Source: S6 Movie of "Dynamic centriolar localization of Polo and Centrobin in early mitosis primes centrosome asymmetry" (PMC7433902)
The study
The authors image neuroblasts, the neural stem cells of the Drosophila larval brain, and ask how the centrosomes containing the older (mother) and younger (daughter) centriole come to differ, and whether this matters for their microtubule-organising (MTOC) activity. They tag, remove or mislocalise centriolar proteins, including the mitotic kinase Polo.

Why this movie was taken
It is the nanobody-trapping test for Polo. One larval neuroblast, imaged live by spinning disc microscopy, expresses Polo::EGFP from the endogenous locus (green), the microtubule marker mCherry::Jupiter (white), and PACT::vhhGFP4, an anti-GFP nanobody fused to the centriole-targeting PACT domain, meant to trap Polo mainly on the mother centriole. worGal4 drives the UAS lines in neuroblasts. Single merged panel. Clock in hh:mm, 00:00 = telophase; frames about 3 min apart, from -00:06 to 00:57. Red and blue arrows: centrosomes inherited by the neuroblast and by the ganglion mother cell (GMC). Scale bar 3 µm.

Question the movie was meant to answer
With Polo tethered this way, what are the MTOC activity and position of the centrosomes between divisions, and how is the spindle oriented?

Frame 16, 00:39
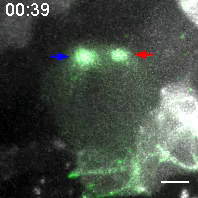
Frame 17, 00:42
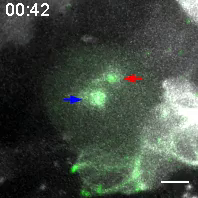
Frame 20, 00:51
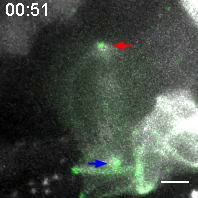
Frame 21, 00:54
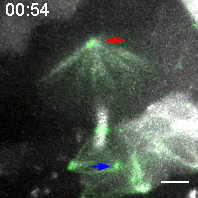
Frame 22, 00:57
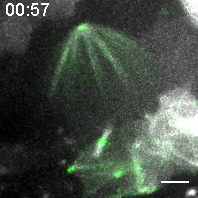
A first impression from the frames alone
Late spindle rotation brings the basal pole onto the Polo- and Jupiter-rich border of the previous daughter, which may be the backup orientation cue. Seen: at 00:39 the two foci lie side by side, roughly perpendicular to the old axis. By 00:45 they are 8.7 µm apart and nearly apical-basal, with the basal-bound focus moving about 5 µm in the last interval. A straight Polo- and Jupiter-bearing strand has sharpened along the adjacent progeny border by 00:39 and persists through mitosis. The basal centrosome approaches it at 00:48 and lies beside or over it by 00:51-00:54. Known: apical polarity and dynein-linked factors orient neuroblast spindles, and other work in larval neuroblasts implicates the last-born daughter in orientation. Inference: when both MTOCs start apically and centrosome memory cannot set the axis, the last-born GMC contact could supply the basal direction for fast correction. The notes credit apical cues only.

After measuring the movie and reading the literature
Spindle swings back; strand not shown to guide
In one fly neural stem cell whose two centrosomes both stay at the top, the division spindle swings back to its old axis within about six minutes; a bright strand below it was already there beforehand, and nothing in the movie shows that it guides the swing.

What would decide this, removal of the last-born daughter, a polarity marker and 3D, is not in these movies. The cause of the rotation is untested here.

The stem cell enters mitosis with both centrosomes apical. At 00:39 they sit 3.8 µm apart across the old axis. By 00:42 their line is 27° from vertical, and by 00:45 the poles are 8.8 µm apart at 3.5°, against 3.4° in the previous division; the axis later drifts to 8-13°. The first reader's numbers hold for this one cell. The authors report the same rotation in the S6 legend and plot it for 37 cells in Fig 6.

The strand is real and carries Polo and Jupiter. Its contrast rises to 41-47 in three of four frames from 00:39 to 00:48. But it was visible, tilted, at 00:21-00:24, and a similar one lies under the previous spindle. Its slope falls as contrast rises, so part of the sharpening may be focus. In this plane the dark cytoplasm ends 2.5 and 1.8 µm above it at 00:39 and 00:42, so it is not clearly the stem cell's border, although a curved edge could mimic the grey layer. The pole is 2.0 µm away when upright and overlaps the strand at 00:51-00:54.

Other movies, one cell each: three of three two-MTOC cells turn from a side-by-side start, and neither control starts that way. Turning is not confined to them: control S1 swings about 50° by its arrow positions, and S7 tips past upright. Basal strands appear in S7 and, by eye, in both controls, whose centrosomes need no rescue. S7's strand does not sharpen at the turn. In S2 the bright strand fades before the turn; a faint line of contrast 13-18 remains. So a bright strand was not needed in one cell; the daughter cell itself was present and is not excluded.

The wider idea, a last-born daughter supplying orientation in parallel to centrosomes, was published in 2018 with ablation, including in sas4 mutants. There the daughter positions the polarity crescent and the spindle follows it. The best reading is thus ordinary alignment to polarity (inferred) beside a progeny microtubule structure (inferred). The authors told reviewers they do not know the molecular nature of the correction. Only whether two-MTOC cells rely more on the daughter remains open.

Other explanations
1) The last-born daughter sets the polarity axis earlier and the spindle follows it (about 50% as an upstream contribution; compatible with the best explanation). For: published ablation. Untested here, no crescent marker.
2) Daughter contact or the strand directly guides the basal pole, as proposed (about 10%). For: sharpening at 00:39, late overlap, shrinking gap. Against: over half the turn done by 00:42 while the pole was still far away; strand older than the turn; S7 strand does not sharpen; S2 turns with only a faint line. S2 still has its daughter cell, so it speaks only to the bright strand, in 1 of 1 such cell.
3) Cell shape or bright neighbours steer the spindle (about 10%). Not testable in 2D.
4) The sharpening is a focus or tilt effect (about 50% for the sharpening only). Slope falls from 20-31° at 00:21-00:33 to near 0° as contrast rises.
5) Trapped Polo creates the strand (about 5%). Against: Jupiter-bearing basal lines by eye in controls S1 and S5.

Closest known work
PMC6138640 (opened in passages), the last-born daughter cell contributes to division orientation of larval neuroblasts, 2018. Same: last-born daughter and its interface as an orientation cue, in parallel to centrosome cues. Axis deviation after ablation 36 ± 20° (n=35), in sas4 mutants 33 ± 26° (n=50), both 49 ± 28° (n=22). It also says tubular membrane extensions of the interface disappear at mitotic rounding. Differs: no Polo trapping or two-MTOC cells; the cue sets polarity, not spindle correction. Left as new: only whether cells with two apical MTOCs depend more on that cue, which these movies do not test.
PMC7433902 (source, opened): rotation and realignment.
PMC6524966, PMC10467427 and PMC10074082: abstract openings only; cortical polarity, Pins/Mud, centrosome asymmetry.
bld10 realignment: known only through the source's citation; not opened.

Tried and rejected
Unconstrained strand search jumped to other features; an anchored search replaced it, still poor at frames 9 and 20-22, so overlap at 00:51-00:54 rests on viewing. Automatic S7 pole-to-strand distances (3.7 µm at 00:51, then 0.6, 3.0 and 0.7 µm) are unreliable because the tracer caught the pole or another edge; taken at face value the last ones would favour contact. Profile code failed at frame 19; gap remeasured in frames 12-17 only. A check failed and gave no data. My first draft said large rotation was absent from both controls and that S2 turned with no strand; both were too strong and are corrected. No calls were left to measure the S1, S3 and S5 strands.

